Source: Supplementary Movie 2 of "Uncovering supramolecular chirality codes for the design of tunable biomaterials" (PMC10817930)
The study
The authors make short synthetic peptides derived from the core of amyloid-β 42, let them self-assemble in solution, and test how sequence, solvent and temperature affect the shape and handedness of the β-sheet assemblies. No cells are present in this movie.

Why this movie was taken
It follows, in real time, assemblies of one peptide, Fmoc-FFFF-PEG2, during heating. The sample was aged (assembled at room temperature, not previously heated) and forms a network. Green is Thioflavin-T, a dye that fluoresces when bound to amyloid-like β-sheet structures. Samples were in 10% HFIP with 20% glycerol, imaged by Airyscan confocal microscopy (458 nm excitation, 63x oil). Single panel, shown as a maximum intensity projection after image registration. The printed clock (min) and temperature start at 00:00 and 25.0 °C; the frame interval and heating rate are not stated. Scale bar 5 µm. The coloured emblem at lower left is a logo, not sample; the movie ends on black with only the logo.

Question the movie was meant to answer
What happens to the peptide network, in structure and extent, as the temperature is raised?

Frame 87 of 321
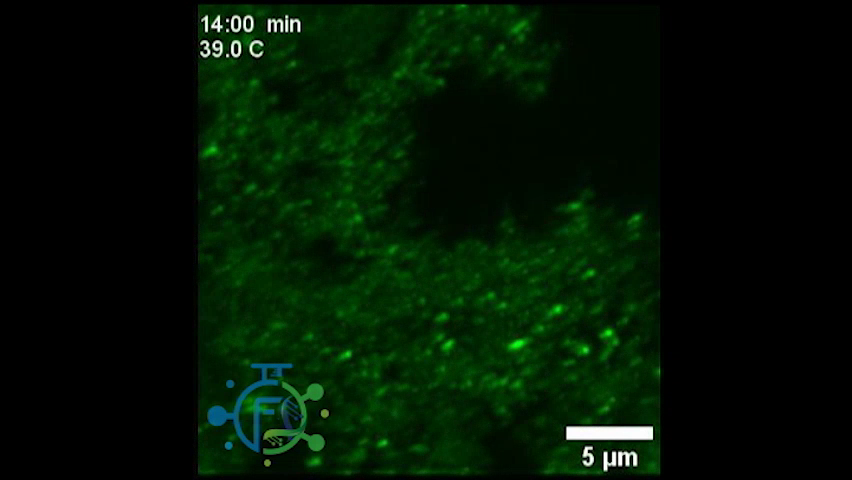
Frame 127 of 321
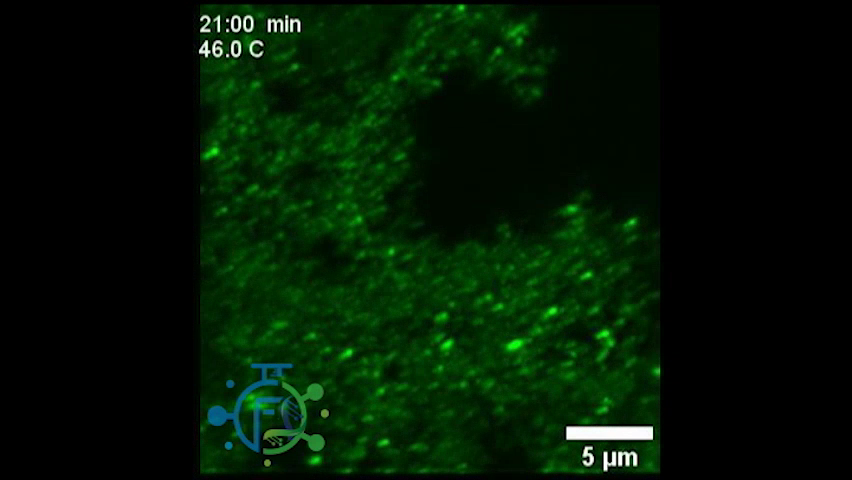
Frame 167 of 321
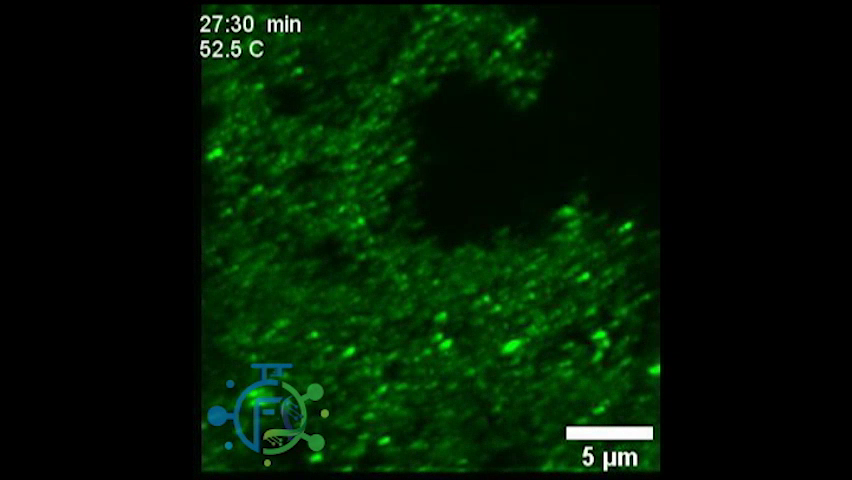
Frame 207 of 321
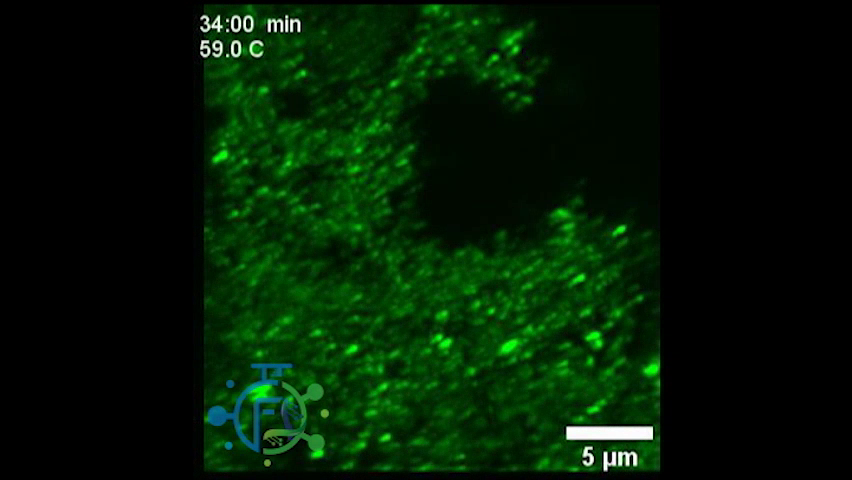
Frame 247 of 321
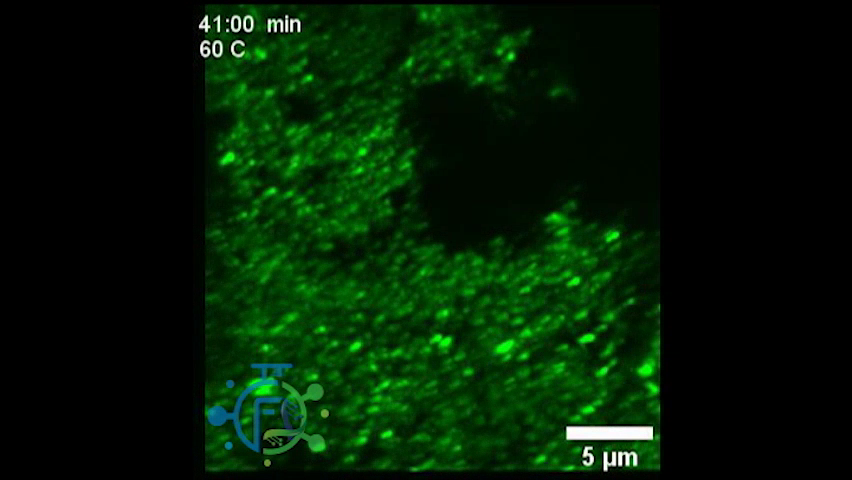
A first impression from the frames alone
The fibril network contracts anisotropically instead of melting, and keeps contracting at constant 60 °C. Seen: recognisable foci on opposite sides approach steadily. Earlier notes put this at about 6% of area by 46 °C, 14% by 59 °C and 30% at the end, roughly twice as much along one axis as across it. My reading of the contact sheets agrees: the leftmost bright focus and the large persistent focus close by about a fifth along the long axis and about a tenth across it. About half of this comes during the hold, so the process needs time as well as heat. Established: supramolecular gels can expel solvent. Inference: heat may let peptide strands form more fibril-fibril contacts (PEG dehydration or loss of HFIP would favour this), so the gel compacts while its β-sheets stay assembled. Pure tilt of a rigid sheet is unlikely, because a fifth foreshortening needs a tilt of more than 35°, or many micrometres of depth change across this field. Evaporation remains possible.

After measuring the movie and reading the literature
Heated peptide gel keeps shrinking after heating stops
In one movie, a heated network of amyloid-like peptide fibrils shrinks to about 69% of its projected area without falling apart, and more than half of that shrinkage happens after the temperature has stopped rising; whether heat, solvent loss or the imaging light drives it was not tested.

The first reader was right about the motion. In this one field, 386 of 398 tracked patches show the network shortening to 0.77 along one axis and 0.89 across it, leaving 69% of its projected area. Synthetic null and stretched sequences, reverse tracking and coarser time steps agree. Nearly every neighbourhood shrinks, and all four sub-regions shrink along both axes, so rigid tilt cannot be the whole story. The registration window limits any scale change to about 3%. Recognisable foci persist: the network compacts and does not melt. The unequal axes are real for the field as a whole, but local directions vary widely, so I would not call this a property of the material.

The paper already reports the contraction of this movie in words, and uses it to argue that ribbons can invert handedness without coming apart. No figure I opened plots it. What measurement adds is timing. Circular dichroism places the inversion at 35.0 °C, apparently complete by about 42 °C. By 35 °C the network has lost only about 2% of its area, and by 44.5 °C about 5%. The rate then keeps rising, from 1.0 to 1.3% per minute during the hold at 60 °C, where more than half of the shrinkage occurs. The bulk of the contraction thus comes later than the inversion it was taken to illustrate, unless glycerol, dye or a lag shifts the transition.

I also asked whether the imaging light could be the cause. Late in the movie the gel near the edge of view is relaxed on three of four sides, though not at the bottom, while the interior shortens. Interior strips rarely look like this (0 of 91 left-right, 6 of 80 up-down), and on the left a brightness step travels with the original field border. But the direct test went against light. Gel that truly came from outside the original scan still shrank in 22 of 33 neighbourhoods over frames 220-317, and over the last interval it shrank exactly as much as the interior, 0.898 against 0.898, though only 28 neighbourhoods could be followed. On the left, the relaxed strip measured had itself been exposed. Light remains possible, at about one in five; uneven tearing of the gel would explain the rim as well.

The best reading is ordinary syneresis: a connected fibril gel compacting through fibril-fibril contact once warm, as in other Fmoc-peptide gels (PMC9299832). Solvent loss is not excluded. Depth, solvent expulsion, reversibility and molecular cause were not observed, and Movie 3 cannot test the result. A sealed, low-light, wide-field repeat with an unheated control would settle the cause.

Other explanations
1. Imaging light drives the contraction (about 0.2). FOR: relaxed rim on 3 of 4 sides; a brightness step on the left that moves with the original field border (inset 6.5, 14, 27 px) and a dark band that does so on the right. AGAINST: material truly outside the original field also shrinks. Frames 220-317: median area 0.929, only 11 of 33 neighbourhoods not shrinking, against 0.816 deep inside. Frames 268-317: 0.898 outside, 6 of 28 not shrinking, identical to 0.898 deep inside. On the left the relaxed strip measured in a check lies 12-40 px INSIDE the original field, so it had been exposed. The bottom has no step over 220-317; a bright aggregate lies outside the right border (116). Few outside points survive (28, against 151 in the synthetic), so the test is weak both ways.
2. Evaporation of water/HFIP (about 0.25, may act together with heat). FOR: contraction goes on through the hold; HFIP boils near 58 °C (established); sealing not stated. No test possible.
3. Uneven syneresis into dense domains separated by tears: fits the relaxed rim without light; compatible with the main explanation.
4. Tilt or focus as sole cause (about 0.05): a rigid tilt shortens one axis only; 0.774 would need about 39° (calculation). It may add to the anisotropy; depth is not visible in a projection.
5. Registration scaling (<0.02): bounded at about 3%.
6. ThT photo-enhancement (PMC11496653) could alter brightness, not positions.
Probabilities of 1 and 2 overlap with the main explanation because causes may combine.

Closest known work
Nearest: PMC10817930 (source, opened): same movie, same contraction, qualitative. New here: the numbers, the two-axis strain, the acceleration through the hold, and its lateness relative to the published inversion temperature.
PMC9299832 (opened, passages): supramolecular gels including Fmoc-dipeptides shrink through fibre-fibre interactions; same kind of process, but bulk and by ageing or composition, with no strain mapping.
PMC10355138 (opened, passages): heat-triggered colloidal gels with spatially uneven syneresis; same class of physics, not peptides.
PMC11496653 (opened, passages): light-dependent ThT brightness; relevant only to a rival.
Searches in checks found no light-confined peptide-gel contraction; a further search was refused by the limit, so absence is weak.

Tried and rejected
Light-confined contraction as the headline: proposed after checks, then tested on material placed by its original position and late-entering material. A check gave the same median area change outside (0.898, n=28) as deep inside (0.898, n=1036), so it was demoted to a rival. A check's rim ratios of 1.2-1.8 were discarded because templates could lock onto the window edge. Contraction along fibrils: foci elongate at 25-29°, near the 22° global axis, but local directions vary too much. A check gave no output (apparently a timeout). Movie 3 gave no usable measure.

